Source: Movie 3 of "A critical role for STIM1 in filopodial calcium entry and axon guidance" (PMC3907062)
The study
The authors culture spinal neurons from injected Xenopus embryos, film calcium in growth cones and their filopodia, and test the ER calcium sensor STIM1 and the channel TRPC1 in store-operated calcium entry and guidance.

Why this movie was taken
It is the TRPC1-knockdown condition of a store-depletion and calcium re-addition experiment. The neurons carry a morpholino against Xenopus TRPC1 (XTRPC1-MO) and express Lck-GCaMP3, a membrane-tethered calcium indicator used to monitor entry through the plasma membrane. In this protocol stores are depleted in calcium-free medium with CPA, an ER calcium pump inhibitor, then external calcium is added back; a label in the last frame reads 2 mM Ca2+. Single panel, wide-field fluorescence, 60X objective, pseudocolour: white is highest signal, black lowest. The printed clock runs from 0.0 to 418.6 s. Capture is stated as every 200 ms, but the file has about 315 distinct frames, so it is probably subsampled (about 1.3 s apart). No scale bar is visible in the frames supplied.

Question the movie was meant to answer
With TRPC1 knocked down, does the calcium signal in the growth cone and its filopodia change during this protocol, and if so where and when?

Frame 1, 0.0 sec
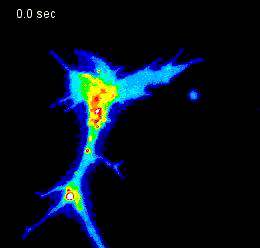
A Xenopus spinal neuron has extended an axon that ends in a growth cone, with a thick central domain, a broad thin lamellar arm to one side and fine filopodia at its margins. More filopodia leave the shaft and a swelling further back. Normally an ER pump (SERCA) keeps calcium stores filled. When they empty, STIM1 in the ER membrane senses the loss, gathers at ER-plasma membrane contacts and promotes opening of entry channels, Orai and, in some cells, TRPC1. The entering calcium refills the ER and can bias the cytoskeleton and adhesion during steering. Here CPA blocks the pump so stores leak empty, and calcium re-addition then tests how much entry remains with TRPC1 reduced by morpholino.

At the start, Lck-GCaMP3 signal is highest in the central domain and the axonal swelling, moderate in the lamellar arm and lowest in filopodia. This gradient need not mean higher calcium centrally, because thicker regions put more indicator-bearing membrane in the wide-field light path. The small intense spots are probably indicator-rich vesicles or membrane folds, though local calcium cannot be excluded. One frame therefore gives a baseline, not evidence of entry, and does not show how far the stores have emptied.

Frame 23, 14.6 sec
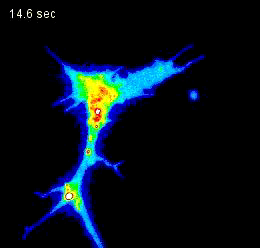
The growth cone is remodelling its edge without a sustained rise in Lck-GCaMP3 signal, so this stretch still looks like baseline. The veil ahead of the central domain withdraws fastest between about 2.7 and 5.3 s, then its edge straightens more slowly until about 12 s, strung between the lateral filopodium and the arm. The quick phase suggests release of a weakly attached veil, with actin retrograde flow and myosin II contraction pulling it in, though a ruffle folding back would look similar. A small bright spot in the veil ends up at the central domain's front, as if carried inward with it.

At the arm's tip the lamella also draws back while two filopodia stay out, one lengthening, so actin assembly at filopodial tips continues beside veil loss. Signal in the central domain, axon and filopodia holds within a few percent. The brightest spots persist rather than flash, favouring indicator-rich membrane over calcium transients. TRPC1-dependent entry remains untested here.

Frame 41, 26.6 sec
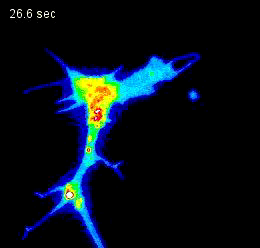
The growth cone is sending out new protrusions while pulling lamella in, and Lck-GCaMP3 signal in the central domain's core and the axon stays at baseline. The central domain's flank opposite the arm brightens by about a tenth between 18 and 28 s as the veil margin ahead of it dims. Membrane folded back from the veil, or interior moving into the flank, would explain gain beside loss; a small local calcium rise remains possible.

From about 21 s a thin filopodium appears on the side opposite the arm and is clearly longer by 26.6 s. Formin- or Ena/VASP-driven actin assembly at its tip is the likely motor, though an existing filopodium settling into focus could add to the apparent growth. Its own signal stays low.

At the arm's tip, the two filopodia swing together until their ends meet, probably by pivoting at their bases. A small spot in the arm drifts steadily toward the central domain, as expected if retrograde actin flow carries it. The bright spots in the growth cone's neck rearrange from one dominant spot into two, which fits moving vesicles or membrane folds better than calcium entry.

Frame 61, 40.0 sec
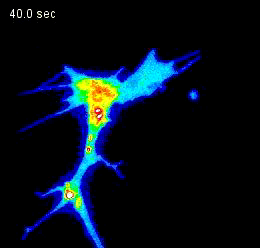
The growth cone's filopodia are repositioning mechanically, with no clear calcium rise in Lck-GCaMP3. The rear filopodium on the side opposite the arm lengthens several-fold between 29.2 and 32.0 s, then holds. That jump is probably too fast for tip actin assembly, so an existing filopodium most likely swung down into focus. The filopodium that emerged around 21 s lengthens only slightly, a pace actin assembly could supply.

The frontmost filopodium on that side bends from about 32 s and sweeps rearward until it lies near its neighbour at 40.0 s. Its tip has probably lost its hold on the substrate, leaving basal actin rotation or drag to swing it.

The arm's front corner slowly advances into a point, suggesting renewed actin assembly. The arm-tip filopodia have separated again, so their earlier contact was not stable adhesion. Slight brightening near the arm tip is too small to call calcium entry, and the paired neck spots persist.

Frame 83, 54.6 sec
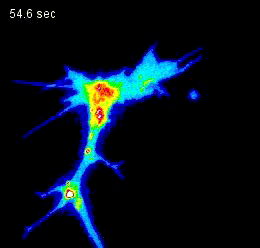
The growth cone is redistributing its thick, membrane-rich interior while still protruding, and no cell-wide calcium rise appears. The central domain draws in from its filopodial flank and its front becomes brighter, gradually from about 45 s. Loss on one side with gain beside it suggests contraction and thickening, though a small local calcium rise cannot be excluded.

In the arm, a patch of Lck-GCaMP3 signal appears by 45 s, sharpens into a ridge by 48 s and persists while changing shape. A membrane ruffle or incoming vesicles would explain this better than a brief calcium transient; sustained local entry remains possible. Signal in filopodia and axon shaft stays near baseline, and the neck spots shrink at the end.

The arm sends a filopodium from its front corner and another from its rear edge, while lamella fills much of the notch beside the central domain after 52 s, probably through branched actin assembly. Opposite, the two front filopodia align and swing forward together, perhaps by adhering.

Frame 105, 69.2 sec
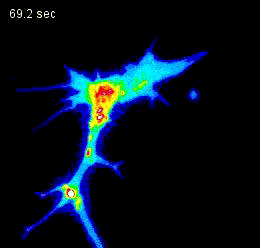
The growth cone is consolidating its arm into a tapered protrusion while Lck-GCaMP3 signal stays near baseline, so no cell-wide calcium rise accompanies it. The two arm-tip filopodia close like a zipper: they remain separate until about 64 s, converge by 66.6 s, and by 69.2 s lamella fills the space between their bases. Branched actin probably fills that web, with filopodial adhesion or bundling possibly helping.

The arm's front-corner filopodium thins and lengthens, a short one appears ahead of the central domain by 61 s, and the rear-edge pair becomes clearer. Opposite, the rear filopodium holds its length until about 66.6 s, then shortens and dims at its far end, through retraction or its tip leaving focus.

The arm's bright ridge persists and drifts slightly toward the central domain, strengthening the case for a ruffle or vesicles in retrograde flow over sustained local calcium entry. A spot at the arm's base, new at 69.2 s, is too brief to interpret.

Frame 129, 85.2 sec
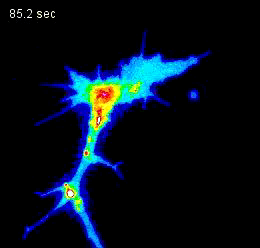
The growth cone is shifting protrusion to the arm's front edge, with Lck-GCaMP3 signal still near baseline. Lamella spreads gradually from the arm's front corner toward the central domain, blunting the corner, probably through branched actin assembly. The corner filopodium lengthens as its base moves along that edge, and the short filopodium ahead of the central domain also grows.

Opposite, the long lateral filopodium shortens slightly, then loses much of its visible length between 80.0 and 82.6 s. Such a step suggests its outer part lost adhesion and recoiled or left focus. The rear filopodium shortens until 74.6 s, then reappears longer at a new angle by 77.2 s, so its earlier shortening was probably partly a focus effect.

The arm-base spot moves to the rear edge and back before vanishing by 82.6 s. This mobility favours a vesicle or membrane fold over calcium entry at a fixed site. The ridge keeps drifting inward and becomes more compact, while the paired neck spots merge into one elongated spot, again fitting membrane movement.

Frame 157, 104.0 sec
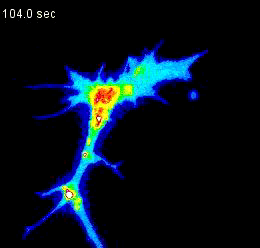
The growth cone is rebuilding the arm's margin, and Lck-GCaMP3 still shows no cell-wide calcium rise. The front-corner filopodium is lost between 88.0 and 90.6 s, while the arm's tapered tip becomes blunt by 94.6 s and gains a second corner, probably through branched actin assembly. A new filopodium projects from the front margin by 104.0 s.

Behind that margin, a patch faint at 88.0 s strengthens from 94.6 s as the veil ahead indents. A forming ruffle or fold is likely, although local calcium entry cannot be excluded. The older ridge reaches the central domain. A spot at the arm's rear edge moves inward by 101.2 s and is lost against the ridge by 104.0 s, favouring retrograde transport of membrane.

Opposite, the lateral filopodium regains its length between 90.6 and 94.6 s, so its earlier loss was more likely defocus than recoil. Its rear neighbour curves by 104.0 s, as a poorly anchored tip would.

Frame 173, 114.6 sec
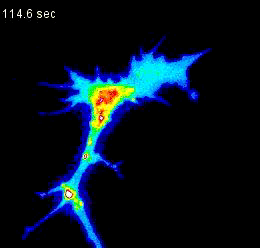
The growth cone appears to flatten the fold at the arm's front margin while extending the arm's rear tip corner, with no cell-wide rise in Lck-GCaMP3 signal. The patch behind the front margin fades steadily from 104.0 s and is nearly gone by 114.6 s, as the small gap ahead of it disappears and the margin reshapes into short points. A relaxing ruffle fits this, although the decline of a slow local calcium signal would look similar.

The arm's rear tip corner lengthens from about 109 s toward a previously separate spot, and nearly meets it by 114.6 s. That spot may be an adherent membrane remnant or a filopodial tip whose thin shaft was too dim to see. The older ridge becomes a taper continuous with the central domain, consistent with its membrane being incorporated there. A new spot at the arm's rear base, present by 106.6 s, weakens by 114.6 s; its origin is unclear.

Opposite, both long filopodia visibly shorten over several frames, probably by retraction, though defocus could contribute.

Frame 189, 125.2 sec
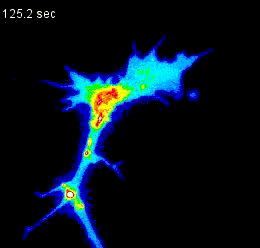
The growth cone is trading protrusions between its two sides, and Lck-GCaMP3 still shows no cell-wide calcium rise. Opposite the arm, the rear long filopodium bends rearward by 117.2 s, is short and curled by 120.0 s, and is gone by 122.6 s. It probably lost tip adhesion, then folded back into the growth cone. The filopodium ahead of the central domain also shrinks to a stub, while one on the arm's front margin lengthens and shifts toward the central domain.

The spot at the arm's rear base advances steadily into the arm, against expected retrograde flow. A vesicle carried along a microtubule by a motor is a likely explanation.

Lamella fills the notch along the arm's rear edge after 120.0 s as its outer margin pulls in. The separate spot stays put, favouring an adherent remnant. Signal in the arm's interior rises slightly from about 122 s; membrane thickening could explain this, but a small local calcium rise remains possible.

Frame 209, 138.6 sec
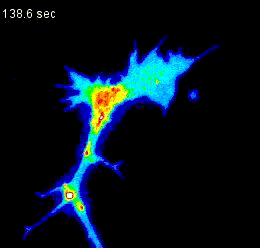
The growth cone is reshaping the arm's rear margin into a point, while Lck-GCaMP3 still gives no cell-wide sign of calcium entry. Lamella joins the rear-edge filopodium to the neighbouring corner by about 130 s, probably through branched actin assembly, and the merged corner then extends rearward into a spike. Meanwhile the arm's outer margin draws inward, widening the gap to the stationary remnant. At the front, the veil between two filopodia recedes and a short new filopodium appears near the arm's tip.

The spot inside the arm barely advances until about 132 s, moves outward between 133 and 136 s, then nearly stops. Stop-and-go travel supports motor-driven vesicle transport over a fixed calcium source. The arm's slight interior brightening spreads briefly, then weakens by 138.6 s without building, so it is not sustained entry, though a small transient remains possible.

Opposite, the remaining long filopodium shortens progressively, favouring retraction over a sudden focus change.

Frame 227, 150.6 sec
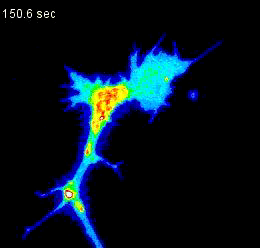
The growth cone is pulling in its arm's outer margin and moving protrusion to the front and rear edges, with no cell-wide rise in Lck-GCaMP3. The pointed rear corner becomes blunt as its spike shifts toward the central domain, and small points appear on the outer margin by 150.6 s. Myosin-driven retraction with renewed actin assembly nearby would fit. At the front, lamella fills the notch between filopodia, while the short filopodium near the arm's tip lengthens from about 144 s.

The spot inside the arm resumes its outward travel until 146.6 s, then stalls near the retracting margin. This again favours a vesicle on a microtubule track, though delivery to the membrane is not shown.

The arm's dimmer rear part becomes about as bright as the rest as it draws in, probably through thickening, although a slight calcium rise remains possible. Meanwhile, the central domain dims slightly in patches and its neck spot shrinks, so membrane redistribution is a better explanation than broad calcium entry.

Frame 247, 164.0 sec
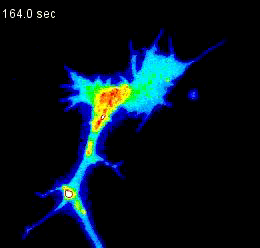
The growth cone is drawing in its arm's outer margin while spreading lamella along the rear edge, still without a cell-wide rise in Lck-GCaMP3. The outer margin straightens progressively as the notch beside the central domain fills, probably through actomyosin retraction at one edge and branched actin assembly at the other. The rear filopodium lengthens and its base moves toward the central domain. At the front, the veil recedes between two filopodia, leaving a deeper notch, while a thin filopodial extension becomes visible by 160.0 s.

The spot near the retracting margin jumps forward and inward by 157.2 s, then slips back and fades by 164.0 s. Its reversal suits a motor-driven vesicle; fading could mean membrane fusion or defocus. Another spot, at the central domain's front corner, is seen only at 154.6 s, so a vesicle or brief local calcium event are both possible.

Signal rises modestly where the arm joins the central domain and persists. Incoming membrane or thickening is likely, though slight local calcium entry remains possible.

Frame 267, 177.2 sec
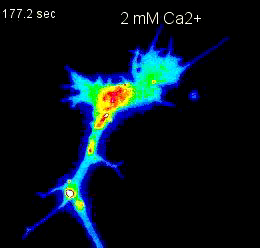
Extracellular calcium returns between 170.6 and 173.2 s, as the 2 mM Ca2+ label shows, but the growth cone has no abrupt, cell-wide Lck-GCaMP3 rise by 177.2 s. Filopodial and axon-shaft signal stays near baseline. The central domain and arm base brighten modestly, but this begins by 168-170.6 s, before the label, while the arm contracts, so membrane thickening probably contributes. Slight early entry remains possible, and a few seconds is too short to judge a TRPC1-knockdown effect.

The arm's rear lamella pulls in and its rear filopodium, present at 170.6 s, is gone by 173.2 s, probably through actomyosin retraction already under way. At the front, lamella bridges toward a filopodium, enclosing small gaps.

The outer-margin spot strengthens by 170.6 s and moves inward, dimming briefly at 176.0 s. Its return makes the membrane fusion suggested earlier less likely; a vesicle or fold carried inward with the indenting margin fits better than a fixed calcium source.

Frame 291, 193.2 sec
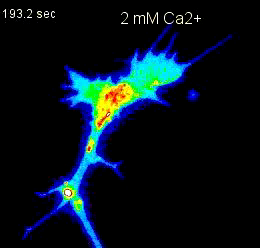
The growth cone narrows its arm and concentrates membrane there, with only a slight, brief change in total Lck-GCaMP3 signal about 20 s after the 2 mM Ca2+ label appeared. The arm's core brightens by roughly a fifth to a peak near 184 s and has lost about half that gain by 193.2 s. The arm loses about 12% of its area while its summed signal stays unchanged, so thickening accounts for most of the brightening. The whole growth cone's summed signal rises about 3% and falls back, so a small calcium pulse remains possible. Filopodia show no flash. This is too early to judge the knockdown: at this delay the paper's control neuron (Movie 1) had gained only about 4%.

Lamella closes the gaps at the arm's front by about 185 s and then fills the corner beside the central domain, probably through branched actin assembly. The outer margin cuts a deeper notch behind the arm, suggesting continued actomyosin contraction. The front filopodia tilt toward the arm's tip, and one lengthens. A spot appears deeper in the arm only at 185.2 s, too briefly to distinguish a vesicle from local calcium.

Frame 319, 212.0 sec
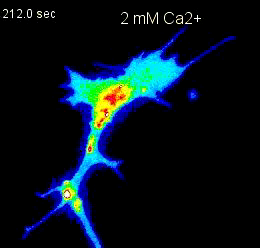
About 40 s after the 2 mM Ca2+ label appeared, the growth cone's summed Lck-GCaMP3 signal is within about 4% of its level before addition, and the arm's interior dims as lamella spreads. The paper's control neuron (Movie 1) had gained about 9% at this delay, so weak entry is favoured only slightly. Filopodia are not entirely flat: those on the shaft and rear swelling, dimmest when calcium returned, brighten slowly from about 190 s, by roughly a sixth overall, without flashing. A small calcium recovery would explain this; a focus shift could contribute, since the detached remnant brightens briefly too.

The two front filopodia meet at their tips by 197.2 s and become one process by 200.0 s as lamella fills between their bases, probably through adhesion or bundling plus branched actin assembly. Nearer the central domain, the arm's front spike collapses after 205 s as a thin filopodium becomes clear across the gap. It may be the spike swung over, or another process settling into focus.

The outer-margin spot moves steadily toward the central domain while lamella largely fills the margin's notch, favouring retrograde flow or motor transport of membrane over a fixed calcium source.

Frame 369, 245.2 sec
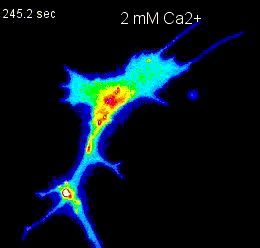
About 70 s after the 2 mM Ca2+ label appeared, the growth cone's summed Lck-GCaMP3 signal is only 3-4% above its level before addition, whereas the paper's control neuron (Movie 1) had gained nearly a fifth by this delay. That favours weakened entry here, but it is one neuron each, and the control's large surge comes later than this, so delay is not excluded. Filopodia on the shaft and swelling finish their slow rise about a fifth above their low, close to their starting level, while the remnant dims again. A small restoration of resting calcium fits better than a lasting focus change.

The arm's two long filopodia lengthen while its tip corner tapers outward, probably through actin assembly. The faint filopodium across the gap vanishes by 217.2 s, through quick retraction or defocus.

Membrane traffic runs both ways: the older outer-margin spot joins the central domain's edge, while a new spot appears at the arm's outer margin at 213.2 s, moves inward and forward until about 229 s, hovers, then nears the front margin. Motor-driven vesicles fit that travel better than a fixed calcium source. By 245.2 s a thin strand of signal links the elongated neck spot to the narrowed rear of the central domain, probably through membrane redistribution.

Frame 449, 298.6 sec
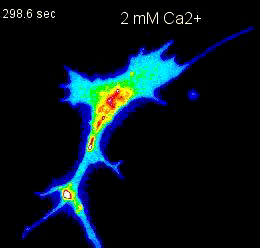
The growth cone is withdrawing one exploratory filopodium while holding another, and about two minutes after the 2 mM Ca2+ label appeared its summed Lck-GCaMP3 signal is still only about 3% above the level before addition. At this delay the paper's control neuron (Movie 1) had gained about a quarter and one of its filopodia had flashed; here no filopodium flashes. Reduced entry is therefore likelier, although the control's main surge had not yet begun, so a delayed response remains possible.

The filopodium at the arm's front holds until 272.0 s, shortens by 280.0 s, has a folded outer end by 290.6 s and is a thicker stub by 298.6 s. Lost tip adhesion with actin retraction probably explains this. A patch at the arm's edge beside the fold brightens at 290.6 s and is gone in the next frame, so folded membrane or a very brief local calcium event are both possible. The arm-tip filopodium lengthens slightly, so retraction is local.

The arm's mobile spot reaches the front margin by 253.2 s, waits beside a small filopodium until about 293 s, then runs inward to the arm's base within some 5 s, as a motor-driven vesicle would. The neck spot intensifies from 280.0 s as the central domain's rear draws into a taper, probably through membrane packing, though local calcium entry cannot be excluded.

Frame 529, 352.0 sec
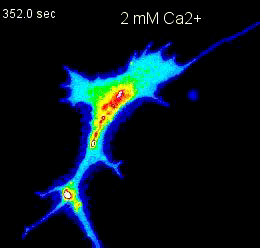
The growth cone is packing its central domain into a narrower, more continuous core while still protruding at the arm, and about three minutes after the 2 mM Ca2+ label appeared its summed Lck-GCaMP3 signal remains about 3% above the level before addition. The paper's control neuron (Movie 1) had gained roughly 40% by this delay and was entering a larger surge, so the gap between them is widening. Filopodia hold the level they reached by about 240 s, without flashes, and the arm and axon shaft are steady. Weak entry is further favoured, though TRPC1's share needs more neurons.

The highest signal in the central domain gradually strengthens and aligns along its long axis. The neck spot shifts slightly forward, and the gap between them closes by about 341-352 s. Membrane or organelles drawn into line along the axonal microtubules would explain this, although a slow local calcium rise remains possible.

The arm-tip filopodium grows beyond the field by about 325 s, as a small front-margin filopodium lengthens and another appears beside it, probably through actin assembly. The arm-base spot dims by 302 s; by 304 s a faint spot sits at the nearby corner of the front margin and stays there, probably the same vesicle.

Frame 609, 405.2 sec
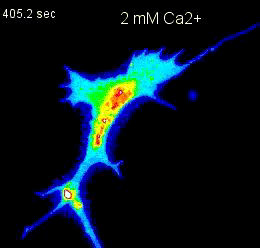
The growth cone's core is spreading its concentrated membrane along the neck, and nearly four minutes after the 2 mM Ca2+ label appeared there is still no abrupt Lck-GCaMP3 rise. The growth cone's summed signal instead creeps up by about 3-4% from about 365 s, partly because its area grows slightly. At this delay the paper's control neuron (Movie 1) had more than doubled its signal, with bright filopodia, so this neuron's entry is clearly weaker, though one neuron each cannot settle TRPC1's share.

The intense neck spot divides into two by 378.6 s and becomes a dimmer, elongated patch by 405.2 s, while moderately high signal fills in around it. The central domain's peak weakens gradually. Redistribution of membrane or vesicles fits this better than new calcium entry, although the decline of a small local rise would look similar.

Protrusion continues locally: the arm's rear-edge filopodium lengthens steadily, and a small front filopodium near the tip extends, probably by actin assembly, while others on that margin shorten. The long arm-tip filopodium becomes slightly kinked and beaded after 378.6 s, suggesting slackening tension or membrane packets, since these small bright points do not spread into a filopodial calcium rise. The faint front-margin spot stays put.

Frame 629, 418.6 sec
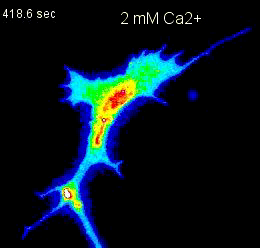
The growth cone ends the movie by pulling in two exploratory filopodia as Lck-GCaMP3 signal edges up across much of the neuron. The brightening is small, about 7% in the arm and 5% in the lamella opposite, with 2-3% in the axon shaft and little in the central domain's core. Because it reaches the shaft and the lamella on the other side, membrane gathering in the retracting arm cannot explain it all. A slow, late calcium rise is possible, and so is a slight focus change, although the detached remnant does not brighten.

From about 408 s the tip of the long arm-tip filopodium returns into the field, and its small bright bead shifts toward the arm with it. The arm's rear-edge filopodium shortens progressively too, reversing its earlier growth. This pace suggests retrograde actin flow outpacing tip assembly, with the bead probably a membrane packet carried inward. A small front-margin filopodium lengthens, so retraction is not general. The neck patch narrows into a strand running to the fixed spot ahead of it, consistent with membrane redistribution.

About four minutes after the 2 mM Ca2+ label appeared, the growth cone's summed signal is only about 9% above its level before addition, against a brief doubling in the paper's control neuron (Movie 1). That is compatible with TRPC1 supporting entry, but one neuron each cannot establish it.

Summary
Store-operated entry normally lets a neuron refill its ER: STIM1 senses store loss and promotes opening of plasma-membrane channels, here possibly including TRPC1. This TRPC1-morpholino neuron reports calcium near the membrane with Lck-GCaMP3, but membrane thickness and folding also shape the signal.

From 0 to about 170 s, the growth cone remodelled without an abrupt, cell-wide rise. The veil ahead of the central domain withdrew mostly within 6 s, the arm spread, gained and lost filopodia and ruffles, and the long filopodia opposite were mostly withdrawn by 138.6 s. Actin assembly, retrograde flow and actomyosin contraction probably drove this. Stationary filopodia on the shaft and rear swelling slowly dimmed.

The 2 mM Ca2+ label appeared at 173 s. The arm's core brightened by about a fifth as the arm narrowed, peaking near 184 s, while its summed signal hardly changed. Stationary filopodia recovered slowly between about 190 and 240 s. Protrusion continued, and the arm-tip filopodium grew beyond the field by about 325 s before pulling back after 408 s. Meanwhile the bright core aligned toward the arm, and membrane-rich signal spread along the neck. A small rise across arm, opposite lamella and shaft appeared at the end.

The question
The signal changes little after calcium re-addition. The growth cone's summed signal stays 1-5% above its previous level until about 390 s and reaches about 9% at the end. Filopodia never flash as in the control; those on the shaft and swelling only rise slowly by about a fifth, back to roughly their starting level (compare 170, 212 and 245 s). The arm's brightening near 184 s starts before the label and is mostly thickening.

In the paper's control (Movie 1), the same measure gains nearly a fifth by 70 s after its label, a filopodium flashes at about 2 min, and total signal more than doubles near 4 min. The STIM1 dominant-negative neuron (Movie 2) drifts up without a surge, and its filopodia do not rise. This neuron was followed just past the control's peak time, so a merely slower response is less likely but not excluded. The result fits reduced store-operated entry, with perhaps a small slow residue. One neuron per condition, with no direct view of store depletion, cannot attribute it firmly to TRPC1 loss. Bleaching could hide part of a slow rise.

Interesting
1. The growth cone becomes one-sided: opposite filopodia shorten to stubs while the bright core aligns with the arm (0.0, 138.6, 418.6 s). This could be commitment to a new direction without a large calcium signal. I am confident of the shape change, not of turning. Imaging microtubules and actin over longer periods would test it.

2. Stationary filopodia dim in calcium-free medium and recover after calcium returns, while the detached remnant beside the arm loses roughly 40% of its signal over the movie with only a brief bump near 200 s. Falling and restored resting calcium would explain the filopodia; bleaching or indicator loss would explain the remnant. The axon shaft does not dim overall, so fresh indicator or rising calcium may offset bleaching. Focus drift could also contribute. My confidence is moderate in the change, low in its cause. A co-expressed membrane-tethered, calcium-insensitive fluorophore would help.

3. Filopodia on the shaft and rear swelling keep almost the same layout for seven minutes while those on the growth cone turn over. They may be better anchored or have slower actin turnover. The contrast is clear, its cause uncertain; paxillin imaging and actin photobleaching recovery could test it.

